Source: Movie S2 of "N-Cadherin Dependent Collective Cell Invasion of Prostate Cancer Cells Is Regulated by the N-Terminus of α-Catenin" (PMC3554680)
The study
The authors film human prostate cancer cell lines embedded in Matrigel, a soft extracellular matrix gel, and on flat surfaces. They test how cell-cell adhesion proteins, namely cadherins and the associated protein α-catenin, affect cell shape and movement.

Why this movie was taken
It is part of the basic description of parental PC3 cells, a line from a prostate cancer bone metastasis, in 3D Matrigel, with no drug or gene perturbation mentioned. Cells were mixed into growth factor reduced Matrigel and observed after two to three days of culture at 37°C. The movie is a single greyscale panel that looks like transmitted light, with no fluorescent marker; the exact contrast method is not stated. The printed clock is hour:min and runs from 00:00 to 07:00; the methods give one image every 10 min, which fits the 43 frames. Scale bar 10 µm.

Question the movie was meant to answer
How do PC3 cells inside a 3D matrix behave over several hours, in shape, position and contact with any neighbouring cells?

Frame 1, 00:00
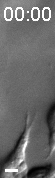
PC3 cells, here embedded in Matrigel, are polarised and already pushing into cell-free gel after two to three days of culture. The matrix, rich in laminin and collagen IV, offers integrin ligands on all sides, yet its mesh is much finer than a cell body. In other 3D systems, an elongated cell advances by extending actin-driven protrusions, gripping the matrix through integrins, then pulling its body and nucleus forward with myosin contraction, deforming or digesting gel as needed. Cadherins, linked to actin through α-catenin, can meanwhile hold neighbours together, so a cell's behaviour reflects a balance between matrix traction and cell-cell adhesion. PC3 cells are often described as low in or lacking α-catenin, which would weaken that link; nothing here reports it.

At this moment one cell tapers from a broad, granular base into a narrow process that forks into two fine tips, roughly 45 µm in all, with no cell visible in the gel ahead. This shape suggests a leading protrusion exploring two paths, though a single frame cannot show whether it is extending or retracting. Other cells lie beside and behind it, and its base closely abuts one of them; whether they adhere or merely overlap in depth is unresolved. The following hours test whether it advances, and alone or attached.

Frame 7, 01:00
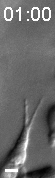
The PC3 cell is extending its front, which settles the earlier question of direction: both branches lengthen by roughly 10 µm, while the fork and broad cell body stay nearly in place. The hour is therefore mostly protrusion, with little net translocation yet. The branches differ in timing. One gains nearly all its length in the first 20 minutes and then stalls, whereas the branch nearer the neighbouring cell grows more steadily until about 50 minutes and becomes a thicker, straight continuation of the shaft.

Actin assembly probably drives both extensions, and the stall could reflect local matrix resistance or weaker integrin grip. The thickening branch may be gaining cytoplasm and adhesion, perhaps becoming the dominant front, although movement into focus could also sharpen it. The cell body remains close to the neighbour behind it, so these frames cannot tell whether cell-cell attachment or slow rearward contraction is holding it back.

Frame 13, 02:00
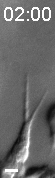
The PC3 cell now withdraws and rebuilds one branch while extending the other, so its front is exploring the gel before the body commits. The branch nearer the neighbouring cell shortens by more than 10 µm in ten minutes and is nearly gone by 01:20. It then regrows at a similar angle, regaining its former reach by about 01:40. This weakens my suggestion that it was becoming the dominant front.

The straight branch ends its stall, creeping at first and gaining roughly 11 of its 19 µm in the last 20 minutes. Such rapid loss probably reflects weak integrin grip, with actin disassembly or myosin pulling outpacing assembly; drift out of focus could contribute. Regrowth along a similar line might follow a path already opened in the matrix.

The fork moves forward about 4 µm and the granular cytoplasm shifts slightly with it, hinting that the body is beginning to follow. Its rear still abuts the neighbour, with no visible separation.

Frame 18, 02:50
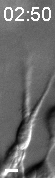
The PC3 cell has moved from probing to translocation: its rear advances about 10 µm, mostly after 02:20, while the fork moves only about 4 µm. The body therefore shortens and rounds as its back catches up, which suggests myosin contraction at the rear pulling against front adhesions. Short ripples beside the fork may be gel deformed by that traction, or tiny side protrusions.

Both branches lengthen first. The straight one gains most of its reach by 02:20, then slows and blurs, probably angling out of focus. The branch nearer the neighbour thickens and leaves view, again a candidate dominant front; its side fork at 02:40 is gone by 02:50.

As the rear narrows, strands still bridge it to the material behind, so release is incomplete. They could be retraction fibres, adhesive tethers or protrusions of a follower. The emerging boundary suggests the broad base I assigned to one cell included a closely apposed second cell.

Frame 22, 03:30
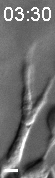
The leading PC3 cell is squeezing its body into its own fork while a second cell moves up behind it. Its rear advances about 19 µm in 40 minutes, speeding up from roughly 3 µm in the first ten minutes to 7 µm in the last. The fork itself moves only about 2 µm, so the rounded body empties into both branches, which thicken near their bases. This fits rear contraction pushing cytoplasm into anchored protrusions. The straight branch also lengthens and bends, partly out of focus, so neither front has yet won.

The material behind keeps pace, filling the vacated path as a smooth, tapered column. This favours a follower cell over the retraction fibres I considered earlier, although a constriction within one long cell is not fully excluded. A small notch travels with the boundary, but most of the interface stays closed. The follower may be held by residual adhesion, or simply using a track the leader has opened in the gel; unlabelled images cannot distinguish these.

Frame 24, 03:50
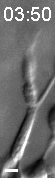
The leading PC3 cell is resolving its two fronts, committing its body to the straight branch. Its rear advances another 15 µm or so in 20 minutes, holding the fast pace reached by 03:30, and arrives at the fork. Cytoplasm now fills the straight branch, which swells into two granular bulges with a slight waist, while its fine tip reaches further into the gel or comes into better focus. The side branch thins markedly at its base, so my earlier suggestion that it was the dominant front now looks wrong. Contraction is probably driving cytoplasm, and perhaps the nucleus, along the wider or better-anchored path; the thin branch may persist because its far end still grips matrix.

The follower keeps pace, its smooth front pressed against the leader's rear. A boundary now crosses nearly the full width, strengthening the two-cell reading. The side branch also lines up with the follower's edge, so which cell now owns its base is unclear.

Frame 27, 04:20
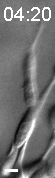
The follower PC3 cell is now pulling in its rear while the leader's body pauses. Over 30 minutes the follower's rear advances roughly 12-15 µm, but the boundary with the leader stays near the fork, so the follower becomes shorter and wider. This repeats the leader's earlier sequence and suggests myosin contraction against a held front.

The side branch broadens at its base and runs continuously into the follower's edge, while the leader's rear looks increasingly distinct from it. It now reads better as the follower's protrusion than as the leader's second front, as I had assumed, though overlap in depth could mislead. If so, the two cells are choosing different paths at the fork.

The leader's waist smooths out and its fine tip extends several micrometres, so protrusion continues without net advance of its rear. Behind the follower, a widening cleft separates a thin strand from a broader column; these could be tail remnants still gripping matrix or cells, or processes of further cells, so detachment remains incomplete.

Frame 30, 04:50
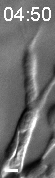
The follower PC3 cell keeps translocating, its rear advancing another 12 µm or so at a steady pace, and the movement is now spreading backward along the chain. Its body shifts toward the fork and the base of the side branch widens, supporting my reading that this branch is the follower's own front. Myosin contraction is probably pushing cytoplasm into it.

The leader makes little net progress. Its rear tapers where it meets the follower, yet one edge remains continuous between them, so contact is not visibly broken. Its fine front process stays extended and thickens near its base, with only the far end dimming by 04:50, so the leader is still holding ground ahead while its body pauses.

Behind the follower, the broad column narrows to a strand stretching toward its rear, while the formerly thin strand beside it fills with granular cytoplasm that moves up by 04:50. This favours a third cell entering the vacated path over a simple tail remnant. The stretched strand could be an adhesive tether, or just the edge of another process, given the relief-like contrast.

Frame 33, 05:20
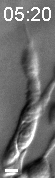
The third PC3 cell is now hauling in its rear, so the contraction wave has passed another step back along the chain. Its granular body moves up against the follower and rounds into a compact oval; once its rear edge is distinct at 05:00, that edge advances roughly 11 µm in 20 minutes, faster in the second half. This supports the third-cell reading. The follower's rear gains only about 7 µm in 30 minutes, so spacing closes, perhaps because its front is blocked or still gripping.

The leader redistributes forward within its length: its front swells while its rear half narrows and wrinkles, consistent with myosin squeezing cytoplasm or the nucleus ahead. Its old fine process abruptly shortens by about 12 µm between 04:50 and 05:00, reaches out again briefly, and is gone by 05:20, probably because its distal grip fails, though part could be loss of focus. A new fine process at a different angle is present from 05:00 on, suggesting the leader is re-steering.

Behind the third cell, contact shrinks to a pinched junction, with a newly exposed strand trailing back. It could be a retraction fibre or the edge of another follower; complete detachment is not visible. A step at the side branch's base leaves its ownership less certain than I suggested.

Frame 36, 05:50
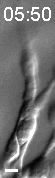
The third PC3 cell finishes its contraction quickly and then stalls, pausing the forward movement of the chain. Its rear advances roughly 6 µm by 05:30, then barely moves, while its front stays pressed against the follower, whose length also hardly changes. The compact oval may be blocked by the cells ahead, held by attachments behind, or both.

The rear clears to reveal two diverging strands. The outer one becomes a smooth continuation of the third cell's edge and lengthens as the pinched junction disappears. A tail still gripping matrix or neighbours could look like this. However, a similar outer strand behind the follower at 04:20 then filled with cytoplasm and became the third cell, so the process of yet another cell pressed against this rear is at least as likely. On the opposite side, granular cytoplasm with a distinct edge lies alongside, probably a further follower, but this makes no clear advance.

The leader holds its position, its rear half slightly slimmer and less wrinkled. Its fine tip blurs away, through retraction or defocus, so re-steering is not confirmed. The side branch dims at 05:40 and recovers by 05:50, more likely a change of focus than a withdrawal.

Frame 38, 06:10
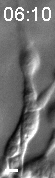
The third PC3 cell ends its stall by lengthening: its front advances about 6 µm toward the fork while its rear makes no clear gain. The boundary ahead of it becomes nearly transverse and meets the lower edge of the side branch, which thickens at the same time. This again favours the follower as owner of that branch, which I had left uncertain, and suggests that follower cytoplasm is clearing the path, at least partly into the branch.

The leader rounds its front and tightens the neck behind it, consistent with cortical myosin contraction moving contents forward, although the bulge itself barely advances. A blurred process ahead becomes clearer, so protrusion may be resuming, or returning to focus.

The further follower now joins the movement, its front sliding several micrometres along the third cell's flank and its rear gaining roughly 3 µm. The transverse line at the third cell's rear fades, so that cell's outline now runs on into the trailing strand. This could be an attached tail, but it would look the same if a process of the next cell were pressed tightly against that rear; the chain shows no clear separation.

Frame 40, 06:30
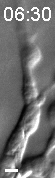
The fork is emptying as the chain moves again: the third PC3 cell pushes about 6 µm further into it, and the column ahead draws its rear up and away. The rear of that column becomes blunt and the neck in front of it thickens, while a dark cleft now separates it from the side branch, whose base fades. The follower has therefore probably moved most of its cytoplasm into the leader's straight path rather than into the branch, bringing the third cell up behind it, although no border between leader and follower is visible in the column. The branch's fading may be partly focus, as at 05:40. A short spur at the branch base continues from the third cell's edge, so my assignment of the branch to the follower is again open.

The leader's bulge, nearly still earlier, advances about 4 µm as its neck lengthens, and the process ahead reaches further and turns. This fits renewed protrusion with cortical contraction.

The further follower wrinkles and gains roughly 3 µm at its rear, but its tip stays put. Its cleft with the third cell becomes less distinct, through closer contact or overlap, and the trailing strand beside it can be traced less far back.

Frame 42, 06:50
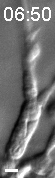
The chain is shortening from behind as the third PC3 cell commits to the leader's path. Its rear boundary moves from oblique to nearly transverse and advances roughly 10 µm, while its front follows the column ahead past the fork. That column rounds at its rear by 06:40, then withdraws about 4 µm by 06:50, with the third cell still pressed against it. Myosin contraction probably drives this hauling, along a track already opened in the gel.

At the back, the trailing strand widens and merges with the further follower between 06:40 and 06:50, forming one flank of a body with a rounded rear. The strand therefore reads better as part of that follower than as the third cell's tail, repeating how the earlier followers filled the strands behind the cells ahead. Its rounding suggests that this rear is now being pulled in. Material still touches it, so full detachment is not shown.

The leader's bulge narrows and moves only 1-3 µm. Its angled process blurs, then sharpens and lengthens beside a clearer straight one, suggesting a new fork in its front, though focus contributes. The side branch now runs smoothly into the third cell's flank, making that cell its likelier owner.

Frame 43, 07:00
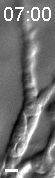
The third PC3 cell is still hauling in its rear, and its cytoplasm now seems to be entering the side branch. Its rear boundary advances about 4-5 µm in ten minutes while its front stays against the column at the fork, so the body shortens as the branch base broadens. My note that it was committing to the leader's path now looks premature.

The leader loses its distinct bulge as its neck thickens into a continuous column, probably because contents from behind are entering the neck. Its angled process shortens or defocuses, so a stable new fork is not established.

The further follower's rear gains only 1-2 µm but flattens against a broad column behind it, probably another cell's process moving into contact, although focus could have revealed it. A longitudinal seam persists beside it.

Over seven hours, these cells advance in pulses of protrusion and rear contraction along a shared track. Close contact persists, but adhesion is untested.

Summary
PC3 cells in Matrigel move by sending slender protrusions into cell-free gel, then bringing up the body behind them. Actin assembly probably drives extension, integrins grip the matrix, and myosin contracts the rear; none is labelled here. From 00:00 to about 02:20 the front cell mainly probes: its two branches lengthen, one collapses and regrows (01:10-01:40), and the body barely moves. Between 02:20 and 03:50 its rear advances roughly 40 µm to the fork, and its contents fill the straight branch. A probable follower keeps pace, then hauls in its own rear from 03:50 to 04:50. A probable third cell repeats this around 05:00-05:30, stalls, then pushes into the fork from 06:00, while the follower ahead probably moves into the leader's path (06:10-06:40). By 07:00 an almost continuous column of closely apposed cells occupies the original path and extends well into gel that was empty at the start, while the side branch persists. Its owner stays uncertain, as do exact cell borders, because cells overlap in depth.

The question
Partly answered. Over several hours, PC3 cells stay elongated while protruding, become shorter and rounder as their rears contract, and lengthen again in a branch (00:00, 02:50, 04:50). They translocate tens of micrometres in pulses rather than steadily. Neighbours follow closely, one behind another, and no clear gap opens along the main column (04:50, 06:10, 07:00), so this group moves as a chain rather than as dispersing single cells. This movie cannot show whether cadherin adhesion holds them or whether they merely share a track, nor does it fix cell number. A companion movie helps: when EDTA removes calcium, a similar PC3 chain loses a junction by about 12 minutes and its cells shorten and draw apart. That fits calcium-dependent adhesion under tension, although EDTA also weakens integrin grip. Companion fields of α-catenin-overexpressing and N-cadherin knockdown cells mostly keep their places, the former largely rounded. One field of each cannot show how typical this is.

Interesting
1. Rear contraction seems to pass backward from leader to follower to third cell (02:20-05:20). Release of space or tension ahead might trigger each step. Confidence is moderate, limited by uncertain borders. Mosaic membrane labels with a myosin reporter, plus laser ablation of the leader, would test this.

2. Followers enter the vacated path, which may be a lasting channel in the gel. Before each advance, a thin strand beside the rear of the cell ahead fills with cytoplasm (04:20-04:50, 05:50-06:50), so followers seem to reach forward before the cell ahead has moved off. In a computational model of neural crest chains, a path of least resistance alone did not keep the chain together, and biased cell contact helped (PMC3367809). Confidence is moderate for shared route, low for mechanism. Fluorescent matrix or beads would reveal a channel; protease inhibitors would test digestion, and α-catenin or cadherin manipulation would test whether cell-cell linkage is needed.

3. The side branch collapses, regrows at a similar angle and survives after the leader takes the other route; it may later belong to a follower. Pre-opened matrix could guide regrowth, and cells may inherit a branch point. Confidence is good for regrowth, though defocus could exaggerate it, and low for inheritance. Fast 3D imaging of differently labelled cells with an actin reporter would decide.

